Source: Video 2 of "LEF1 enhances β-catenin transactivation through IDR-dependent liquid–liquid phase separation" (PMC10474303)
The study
The authors ask how LEF1 and β-catenin work together to switch on Wnt target genes. They image the two proteins in cultured cells and also test purified recombinant proteins in a test-tube assay.

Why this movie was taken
It is part of the in vitro description of LEF1. There are no cells in view. The red signal is mCherry fused to LEF1, made in Sf9 insect cells and purified. In the paper's general assay, protein is diluted in 50 mM Tris-HCl, 150 mM NaCl, 1 mM DTT, pH 7.5, with 10% PEG-6000 as a crowding agent, and a 5 µl drop is imaged on a glass-bottom dish; the paper calls the red bodies droplets, and those imaged have settled on the glass. The protein concentration for this movie is not given. Single panel, one colour. The printed clock runs from 00:00 to 00:50, probably minutes:seconds, over 11 frames (about 5 s apart if evenly spaced). Scale bar probably 2 µm, as in the matching figure.

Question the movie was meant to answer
How do LEF1 droplets behave over time, and do their shape, size, number or position change?

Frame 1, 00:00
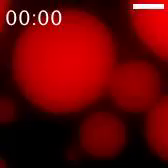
Purified mCherry-LEF1 has already separated from the buffer into protein-rich droplets, so the movie starts after condensation. In cells, LEF1 binds Wnt target genes through its HMG box and recruits β-catenin through its N-terminus; most of the rest of the protein is predicted to be disordered (PMC11460698). Weak, multivalent contacts between such flexible regions probably hold LEF1 together here, helped by PEG, which crowds the protein. With no β-catenin, DNA or cell machinery described in the mix, the assay asks what LEF1 can do by itself.

The bodies have smooth, nearly circular outlines, as expected if surface tension rounds a liquid, although a gel that set after rounding would look the same. Those fully in view range from about 1 to 6 µm across if the bar is 2 µm, a mixture that growth by protein capture or earlier fusions could produce. Smaller droplets look dimmer, probably because they are thinner or lie off focus, so this need not mean less concentrated LEF1.

The largest droplet and its smaller neighbour lie almost edge to edge, with mCherry signal between them nearly as strong as in the smaller droplet itself. Blur could bridge a real gap, so contact is unproven. That neighbour's other side also lies very close to a further droplet, with a slightly weaker signal across that gap. If they are liquid and touch, a neck should widen and the pair should relax into one rounder body; gelled droplets would stay stuck as a doublet.

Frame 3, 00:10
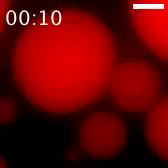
The LEF1 droplets hold steady over these 10 s: none visibly grows, shrinks, moves or merges, and mCherry signal in the largest is essentially unchanged. Condensation is therefore not adding noticeable material on this timescale, which fits a dense phase near balance with the surrounding buffer, although slow exchange or coarsening would be missed. Individual LEF1 molecules could still be swapping in and out, since a steady outline does not report turnover.

Even the small droplets keep their places. Freely suspended bodies this size would probably jiggle by a noticeable fraction of a micrometre, so adhesion to the glass probably holds them.

The large droplet and its close neighbour remain two rounded bodies with no clear widening of the signal between them. That leaves three options: a thin layer of buffer still separates them, they touch but have not begun to fuse, or the material is too viscous or gel-like to relax this quickly.

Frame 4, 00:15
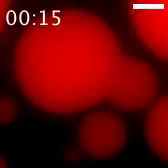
The large LEF1 droplet and its neighbour have begun to fuse: within about 5 s, a continuous bridge of mCherry-LEF1 roughly 3 µm wide (if the bar is 2 µm) has replaced the narrow boundary, nearly as wide as the smaller droplet. Probably the last film of buffer drained and ruptured, then surface tension pulled protein into the sharply curved neck. The outer ends of the pair have drawn slightly inward, as expected when a joined liquid shortens, and the unchanged neighbours argue against a focus shift.

LEF1 molecules must therefore rearrange their contacts within seconds, so the earlier gel-like option now looks unlikely for this pair. A buffer film or delayed fusion better explains the wait.

The smaller lobe remains dimmer, probably because it is still thinner; incomplete mixing could contribute. Clefts on both sides of the neck show that rounding is unfinished, perhaps slowed by viscosity or glass adhesion.

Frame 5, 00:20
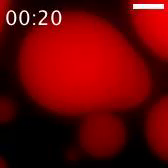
The fusing LEF1 pair has passed from a two-lobed body to a single egg shape, as surface tension keeps driving protein into the concave neck. The cleft on one side is gone and the other has flattened almost to a straight edge. Both outer ends have pulled in by about 0.3 to 0.4 µm (if the bar is 2 µm), so the body shortens as its waist fills, while the surrounding droplets hold their size and place. Most of the reshaping took roughly 5 to 10 s, which points to a viscous liquid rather than a set gel.

The former smaller lobe has brightened and the mCherry peak has shifted toward it, probably because protein flowed in and thickened it; with one label, mixing cannot be separated from thickening. The retreating ends suggest that any adhesion to the glass is too weak to pin the edge.

The shape change also rearranges who is close to whom. The withdrawing lobe widens the gap to the droplet beyond it, while the filling cleft brings the merged edge against the small droplet beside it. Signal across that second gap has risen to nearly nine-tenths of the small droplet's own, so contact is possible, but the small droplet keeps its round outline and has not been pulled in.

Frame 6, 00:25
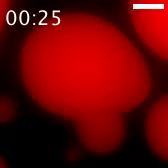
The merged LEF1 droplet has started a second fusion, now with the small droplet beside it. In about 5 s the narrow, faint boundary between them has given way to a continuous mCherry-LEF1 neck about as wide as the small droplet (nearly 3 µm if the bar is 2 µm). The first fusion probably set this up: as its cleft filled, the edge moved outward until the last buffer film could rupture.

Surface tension is again filling the concave junction. The small droplet's far end has drawn in by roughly 0.2 to 0.3 µm, and its signal now grades upward toward the neck, probably from thickening and some mixing. Its higher internal pressure should drive net flow into the larger body, though one label cannot show this.

The first merger meanwhile keeps rounding, its far side retreating slightly, and its filled flank now lies closer to the large neighbour on that side without joining it. Nearby unjoined droplets hold steady, so growth here comes from coalescence rather than visible capture from solution, and liquid behaviour is not peculiar to one pair.

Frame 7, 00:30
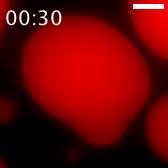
The merged LEF1 droplet is absorbing the small one: its separate lobe has become a blunt taper on a single body as surface tension fills the concave junction from both sides. The clefts that marked the neck 5 s ago are now almost straight edges, and the tip has drawn in by another 0.4 µm or so (if the bar is 2 µm). The former lobe's mCherry signal has risen, most clearly near its base, as expected if LEF1 flows into the junction and thickens it, though mixing could also contribute.

This stage took about as long as in the first fusion, so both junctions probably relax with similar material properties. Glass contact could still slow them, so the timing alone cannot give viscosity. The remaining taper shows that rounding is incomplete.

The droplet facing the filled cleft stays separate and steady, as does the tiny one near the tip. Closeness alone has not triggered fusion; the intervening buffer probably has to drain first.

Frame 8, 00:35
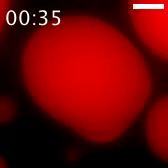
The merged LEF1 droplet has nearly erased the small droplet as a separate lobe, and the remaining bump is sinking into the combined outline. The tip draws in by roughly another 0.2 µm (if the bar is 2 µm), half the previous step, while the flank facing the nearby droplet moves outward by a similar amount, changing from nearly straight to gently convex. Shortening at the end while the side fills is what surface tension should produce in a liquid of roughly constant volume.

Rounding is uneven: the opposite flank has moved out less and remains almost straight, so a blunt corner persists. Local glass adhesion could hold that edge back, or the off-centre junction may simply have left more to fill there. With the sharp curvature gone, the driving force is weaker, so the remaining relaxation should slow.

Filling the flank has narrowed the buffer gap to the nearby droplet to about 0.5 µm, but the signal across it is still clearly weaker than it was across the second junction just before that fusion, so the two are probably still separated. The surrounding droplets remain steady.

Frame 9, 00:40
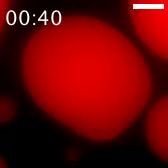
The merged LEF1 droplet is still smoothing out its corner, but more slowly: its tapered end draws in by about 0.13 µm (if the bar is 2 µm), against roughly 0.2 µm in the previous 5 s, and the flanks barely move. The corner left by the absorbed droplet is blunter, although the flank beside it remains nearly straight. This gradual slowdown fits a liquid whose curvature is evening out, because smaller pressure differences across the surface leave less force to move protein.

The rest of the body does not share in the change. Its far side has stopped retreating, and away from the taper it stays about 1.2 times longer than wide. Glass adhesion could be holding the outline there, or the remaining force may be too weak to show in 5 s.

The mCherry signal stays highest near the middle and fades smoothly toward the rim, with no separate peak marking the former droplet, as expected for a single thick body. The adjacent droplets keep their size and place, and narrow buffer gaps persist on two sides, so no third fusion has begun.

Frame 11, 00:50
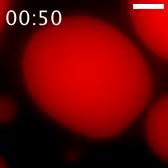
The merged LEF1 droplet is in the slow tail of relaxation: over 10 s its tapered end draws in by only about 0.2 µm (if the bar is 2 µm), a little slower than in the preceding interval. The straight flank now bows slightly outward and the corner is softer, so any glass adhesion there is not holding the edge completely fixed. The broader elongation has not relaxed: away from the old corner the body is still about 1.2 times longer than wide, as it was at 00:30, and its long axis still lies along the line of the first fusion. Glass pinning, the large neighbour close against one long side, or partial elasticity could each hold it; slow flow alone fits less well after such quick neck filling.

The mCherry signal stays smooth and the neighbours hold steady, with no third fusion across the narrow buffer gaps.

By this last frame, three droplets have become one through two fusions, each losing its neck within about 5 to 10 s. Purified mCherry-LEF1 therefore behaves as a viscous liquid that grows here by coalescence, apparently without β-catenin or DNA. Crowding by PEG probably helps, so the movie cannot show that LEF1 condenses this way in cells, and molecular turnover would need a test such as photobleaching recovery.

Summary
Purified mCherry-LEF1 has already condensed into protein-rich droplets when the movie opens, probably through weak, multivalent contacts helped by PEG crowding. From 00:00 to 00:10 the droplets hold steady, so capture of protein from solution adds nothing visible. By 00:15 the largest droplet has fused with its close neighbour through a broad neck. Surface tension then fills the junction, and the pair becomes a single egg shape by 00:20. This moves the merged edge up to a third droplet, probably letting the last buffer film rupture, and a second neck is open at 00:25. The third droplet is a blunt taper by 00:30 and nearly erased as a lobe by 00:35. From then to 00:50 the last corner sinks in ever more slowly as curvature evens out, leaving one smooth body whose overall elongation has stayed almost constant since 00:30. LEF1 contacts must therefore rearrange within seconds, as in a viscous liquid. No β-catenin, DNA or cell machinery is described in the mix.

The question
The movie answers clearly for this small group: LEF1 droplets fuse and their junctions smooth out within seconds. Number falls from three to one through two fusions (00:10 to 00:15, and 00:20 to 00:25). Shape passes from separate rounded bodies through necks (00:15, 00:25) to a smooth, still elongated body (00:35 to 00:50). Size increases by coalescence, from about 6.3 µm across to about 8.6 by 7 µm (if the bar is 2 µm), with no visible growth of unjoined droplets. Position changes mainly where fusing droplets draw together; the others stay in place. It answers only partly how LEF1 droplets behave generally: it shows two linked events in under a minute, without full rounding, molecular turnover, a PEG-free comparison or evidence from cells.

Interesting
1. The merged droplet's footprint roughly equals the three starting footprints combined (about 46 to 48 µm² if the bar is 2 µm), and their total mCherry signal rises by about a tenth while unjoined droplets do not brighten. Fusing spheres should lose about a fifth of their footprint, and so should flattened caps that keep one contact angle. A pinned contact line, incomplete rounding in height, or more protein entering the focal slice could explain both. Confidence is low to moderate, because focal plane and blur affect areas. Confocal z-stacks on bare and passivated glass would test this.

2. Fusion decides which droplets can fuse next. The first merger brought the third droplet within reach, but pulled its own lobe away from a neighbour it had sat beside, unfused, for at least 10 s. The merged edge later came back to within about 0.5 µm of that neighbour, and of a large one on another side, without joining either; these gaps look wider than the one that closed at 00:25. Film drainage or surface charge may set the wait, and condensate surfaces are thought to govern stability against coalescence (PMC11053090). The sequence is clear, the cause uncertain. Varying salt, and bringing droplets together with optical tweezers, would help.

3. Necks fill within 5 to 10 s, yet from 00:30 to 00:50 the body stays about 1.2 times longer than wide, along the axis of the first fusion, while the last corner keeps relaxing. Weak driving force alone fits this poorly. Glass pinning, hindrance by the large neighbour against one long side, or partial viscoelasticity could explain it; I cannot choose. Longer recordings, isolated pairs on passivated glass, and photobleaching recovery in fresh and aged droplets would separate them.

